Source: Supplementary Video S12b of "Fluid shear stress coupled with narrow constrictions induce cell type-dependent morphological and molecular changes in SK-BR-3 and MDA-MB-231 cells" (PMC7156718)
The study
The authors push suspended human breast cancer cells (SK-BR-3, epithelial-like; MDA-MB-231, mesenchymal-like) by pressure-driven flow through PDMS microchannels that mimic blood capillaries, film them, and examine their mechanics, nuclei, DNA damage marker and gene expression.

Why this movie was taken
It is one of four example movies, one per confined channel design, each of an MDA-MB-231 cell at a constant applied pressure of 10 kPa. This one is the "Confined – Type 1" design: a channel 420 µm long and 15 µm high, with 11 constrictions, each 20 µm long and 6 µm wide at the narrowest, separated by chambers 20 µm long and 26 µm wide. Suspended cells are about 15 µm across. Single-panel transmitted-light view with no fluorescent marker; the channel runs horizontally. Acquired at 100 frames per second; the printed clock runs from 0.00 to 1.66 s. Scale bar 20 µm. The flow direction is not stated.

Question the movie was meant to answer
How does a single cell move and change shape along a channel with repeated short constrictions, and how long does it spend in each part?

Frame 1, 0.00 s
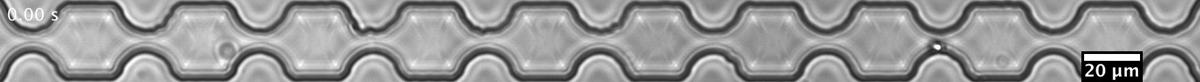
The system is a single MDA-MB-231 cell, a mesenchymal-like breast cancer cell, about to be pushed by fluid through an artificial capillary. In suspension such a cell rounds up to about 15 µm. Its cortex, a thin actomyosin layer under the membrane, resists bending and stretching, its cytoplasm flows slowly like a viscous fluid, and its nucleus is usually the largest and stiffest part. To pass a 6 µm throat, the cell must narrow to less than half its resting width, and either lengthen along the channel or fill out the corners of the 15 µm-high slot, which is no taller than the cell itself. Each 26 µm chamber then gives it room to round up again, though only for as long as the flow leaves it there. At 10 kPa, transit is driven by pressure rather than by crawling, which takes minutes to hours. The repeated throats therefore test how quickly the cell deforms, how much shape it recovers, and whether earlier squeezing makes later passages easier.

At 0.00 s no cell is in the channel, but the path is not uniform. A small refractile particle, with a core about 2 µm across and a dark rim of about 4 µm, already sits against the wall of the ninth throat and covers about half of its width in projection, so that throat may resist a cell more than the others. The round object in the second chamber, roughly 5 µm across, is too small to be an intact cell and could be a fragment or a mark in the device. The flow direction cannot yet be read.

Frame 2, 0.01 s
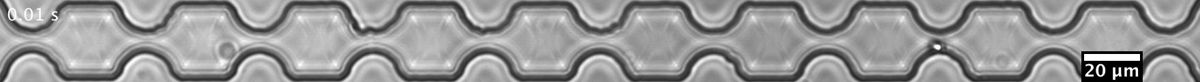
The cell has still not entered the visible channel: over these 10 ms every chamber and throat stays free of cells, so no squeezing has begun.

The roughly 5 µm round object in the second chamber has not moved, and neither has the particle in the ninth throat. Pressure-driven flow would probably carry a free particle this small a visible distance even in one frame interval, because nothing that size needs to deform to pass a 6 µm throat. Both are therefore more likely stuck to a wall or part of the device than fragments travelling ahead of the cell. One interval is too short to settle this, and the flow speed is not directly visible, since the medium carries no moving tracer. The flow direction also remains unreadable until the cell appears at one end.

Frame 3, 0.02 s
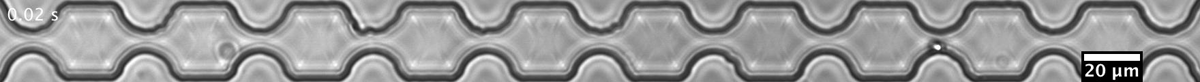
The cell has still not reached the channel: at 0.02 s no chamber or throat holds a cell, so neither cortex nor nucleus is yet under confinement here.

The small round body in the second chamber keeps its place beside the throat wall for a second interval, as does the particle in the ninth throat, which strengthens the view that both are attached or part of the device. If most of the 10 kPa dropped along this open channel, medium would run at tens of millimetres per second or faster, sweeping a free particle in midstream out of view within one or two frames. How much of the pressure drops upstream or downstream is not known, however, so the real flow may be far slower. The round body's place in the chamber's corner leaves another alternative, because flow is slowest near walls and a loose fragment could linger there. Flow direction is still unknown.

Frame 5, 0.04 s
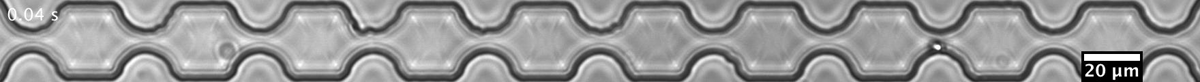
The cell is still outside the visible channel at 0.04 s, and nothing in the system has visibly changed: no chamber or throat holds a cell, and the ninth-throat particle has not moved. Nearly the whole 420 µm channel is in view, so the cell must be either at or beyond one of the ends, still being carried toward the entrance or perhaps already deforming at its mouth.

That second possibility is another reason not to assume fast flow. A cell lodged at the entrance would take up much of the 10 kPa as a pressure drop across its own body, and medium would only leak past it slowly. The small round body's unchanged position over 40 ms therefore still favours attachment to a wall or a mark in the device, but it does not prove that fast flow is passing it. The frames cannot yet separate a cell in transit from one squeezing in, and the flow direction remains unknown.

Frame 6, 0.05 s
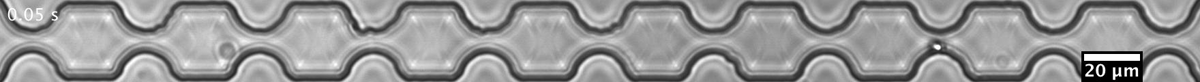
The cell has still not come into view at 0.05 s. Every chamber and throat is free of cells, and both the small round body and the ninth-throat particle keep their places, so the system shows no visible change over this 10 ms. The faint differences inside the third chamber do not mark a cell edge or a protrusion arriving.

These first 50 ms therefore say nothing yet about how the cell deforms. They should not be counted as time spent in any throat or chamber, because the delay could come from the cell's position upstream or from slow squeezing at an entrance out of view. Cell transit can be timed only once a leading edge appears at one end, which will also show the flow direction.

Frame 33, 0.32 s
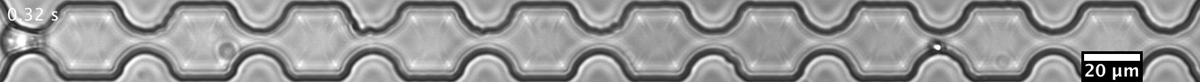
The cell has arrived and is now jammed at the first constriction, where pressure is forcing it into the throat. Its edge appeared at 0.25 s at the end nearest the small round body, so flow runs from there toward the far end.

Within about 10 ms its front reached the narrowest point, and it has since narrowed to a wedge filling the throat, while its broad, rounded rear remains behind on the entrance side. From 0.27 to 0.32 s the bright spot in the cell body advances only about 2.5 µm, with the steps shrinking from about 0.9 to 0.3 µm per 10 ms, and the leading end moves a similar distance. This slowing creep is what a viscoelastic body would show: cortex and cytoplasm deform first, then the bulkier part, probably including the nucleus, resists. Wall friction could also slow it. The nucleus cannot be identified, because the bright spot may simply be light focused by the cell.

Entry has so far taken about 70 ms and is not finished. The small round body still has not moved, supporting attachment.

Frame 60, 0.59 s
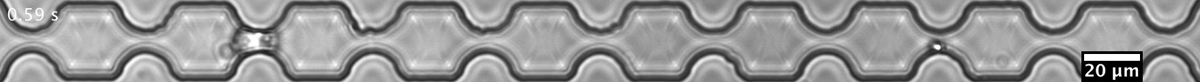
The cell has cleared the first two throats and is now squeezing through the third, having rounded up in each chamber between. The first throat held it for about 0.17 s: it crept until about 0.41 s, sped up, and then shot out between 0.42 and 0.44 s, reaching nearly 10 µm per 10 ms. Slow creep ending in sudden release suggests that resistance falls once its bulkiest part passes the narrowest point. By 0.44–0.45 s it was already rounded in the first chamber, so its elastic cortex and internal pressure undo most of the visible squeezing within about 20 ms. The second throat then held it for only about 0.05 s.

In the first chamber the cell stayed near the midline and crossed in about 0.025 s. In the second, nearly round and about 14 µm across, it ran along one side wall, about 4 µm off the midline, and took about twice as long, probably because flow is slower near walls. It then swung into the third throat: its bright spot moved about 7 µm between 0.55 and 0.56 s, then slowed to about 1.5 µm in the last 10 ms as its domed rear was drawn into the taper.

The small round body stayed put as the cell passed over it, so it is probably a mark in the device or something firmly stuck to it.

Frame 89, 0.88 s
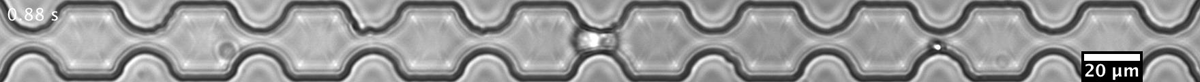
The cell has passed the third, fourth and fifth throats since 0.59 s and is now squeezing through the sixth, at nearly the same stage as it was in the third. Those three throat-plus-chamber units took about 0.12, 0.08 and 0.09 s. The two before, counted from the middle of the first throat, took about 0.08 and 0.11 s, so apart from the long first entry there is no steady speed-up so far and no evidence here of progressive softening. Throats three to five each held the cell for about 0.05–0.06 s.

Much of the variation arises in the chambers. In the third, the cell again ran along one side wall and took about 0.065 s, while it crossed the fourth and fifth in about 0.03 s each. Slower flow beside the wall, or contact with it, would explain the difference.

In the fifth chamber the cell was slightly oval and off-centre toward the opposite wall. Its long axis swung from oblique to crosswise between 0.83 and 0.84 s, probably through rotation in uneven flow, though wall compression could contribute. Its bright spot then advanced about 7 µm in 10 ms, slowing to about 2 µm per 10 ms once the body plugged the throat. Its front still emerges as its rear narrows, so entry resistance persists; whether the nucleus dominates it remains unresolved.

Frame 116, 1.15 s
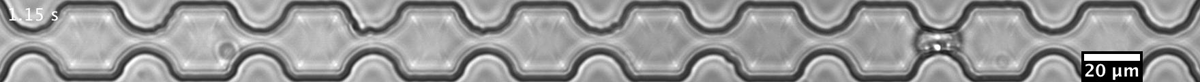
The cell has passed the seventh and eighth throats and now plugs the ninth, where it is creeping much more slowly. The step from sixth to seventh throat took about 0.06 s and from seventh to eighth about 0.07 s, quicker than most earlier units. The throats themselves held it for only about 0.03 and 0.04 s, and it crossed the sixth and seventh chambers near the midline in about 0.03 s each. Easier deformation after repeated squeezing could contribute, but so could the more central path. In the eighth chamber it moved off-centre and turned crosswise before entering the ninth throat at about 1.07 s.

From 1.10 to 1.15 s the cell advances only about 0.3–0.4 µm per 10 ms, roughly a fifth of its pace at a similar stage in the sixth throat and close to its creep in the first. A likely cause is the bright particle on the throat wall: it was there before the cell came and stays fixed while the cytoplasm slides past. It probably narrows the gap and adds drag, though its height in the channel is unknown, and the crosswise entry or the nucleus could also slow the cell.

The cell stays only about 13–15 µm long despite its narrowed waist, so it probably fills the corners of the slot from floor to ceiling, conserving volume without much elongation.

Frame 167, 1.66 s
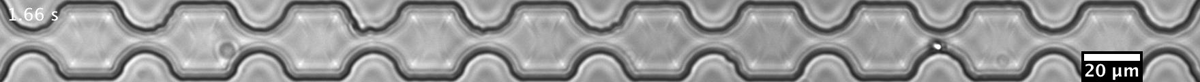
The cell frees itself from the ninth throat, passes the last two quickly and leaves the channel. It creeps until about 1.17 s, then accelerates and shoots out between 1.18 and 1.20 s at up to about 8 µm per 10 ms, so the ninth throat held it for about 0.13 s in all. The sudden release repeats what happened at the first throat and fits resistance falling once the bulkiest part is through.

In the ninth chamber, at 1.20–1.21 s, the cell rounds up again near the midline. It then clears the tenth throat in about 0.03 s, crosses the tenth chamber in a similar time, is in the eleventh throat by 1.29 s and is out of view by 1.33 s. These last units, about 0.06 s each, are as fast as any before, so the slowdown was local and left no lasting stiffness or damage that hindered passage. The particle remains on the ninth throat's wall, firmly attached, and is still the likeliest source of the delay; its changing outline follows focus, as the walls also change.

The cell spent about 1.1 s in view, over a quarter of it in the first and ninth throats. From 1.33 s only medium passes and no large fragment remains, which suggests that the cell passed largely intact. Survival, nuclear damage and final shape beyond the outlet cannot be judged.

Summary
A suspended MDA-MB-231 cell behaves here as a soft, viscoelastic body pushed by pressure; crawling would be far too slow. Its cortex, cytoplasm and nucleus must fit 6 µm throats, then can recover in wider chambers. The cell appeared at 0.25 s, wedged into the first throat within about 10 ms, crept there until about 0.42 s and then shot out. It was rounded in the first chamber by 0.44–0.45 s, in the third throat at 0.59 s, the sixth at 0.88 s and the ninth from about 1.07 s. It stalled there until 1.18–1.19 s, passed the last two throats quickly and was gone by 1.33 s, after about 1.1 s in view.

From throat centre to throat centre, the ten units took about 0.08, 0.11, 0.12, 0.08, 0.09, 0.06, 0.07, 0.16, 0.06 and 0.06 s. The slow first entry and the ninth-throat stall stand out. Later units are somewhat quicker, but part of that comes from a more central path through the chambers, so softening by repeated squeezing is possible but not shown.

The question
The movie answers this well for one cell. It moves in steps: it plugs a throat, creeps as its rear narrows, is suddenly released, rounds up within about 20 ms to 13–14 µm, and enters the next throat. In the throats it stays only about 13–15 µm long, so it probably fills the slot's height rather than stretching. Counting the time its centre spent in each 20 µm stretch, the first throat took about 0.17–0.18 s, throats two to six about 0.05–0.06 s each, the ninth about 0.13 s, and the seventh, eighth, tenth and eleventh about 0.03–0.04 s. Chambers took about 0.025–0.04 s, except the second and third, where the cell ran along a side wall for about 0.05 and 0.065 s. Timing is good to about one frame, 0.01 s. The shape after the outlet is not seen, and one cell cannot establish typical behaviour.

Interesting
1. The first throat held the cell three to four times as long as most later throats. In the paper's movies of the Type 2 and Type 3 designs, an MDA-MB-231 cell also stalls by far the longest at the first throat. The cortex or nucleus may yield at first squeezing and not regain its stiffness in the few tens of milliseconds before the next throat, even though the outline rounds up. HL60 cells given time to recover completely showed no faster entry into a second constriction [PMC4778142], so rest time may matter. Pressure and flow conditions at the channel mouth are an alternative. Confidence is high in the delay, low in its cause. Compare many cells, with actin inhibited or with longer rest chambers.

2. The cell stalled in the ninth throat, the only one with a bright particle stuck in its gap, and was fast again in the next two. Local narrowing or adhesion probably added drag, though the cell also entered after turning crosswise. Confidence is high in the stall and moderate that the particle caused it. Compare successive cells in that throat with particle-free throats, and label nuclei.

3. The cell's path across a chamber seems to set its time there: it was slowest along a side wall in the second and third chambers and fastest near the midline. It also turned crosswise in the fifth and eighth chambers. Slow near-wall flow and wall friction could cause the delay, and uneven flow the turning, which may decide how the nucleus meets the next throat. Confidence is moderate in the link and low in its consequences. Track labelled nuclei and membranes at higher speed, relating path and orientation to entry time.

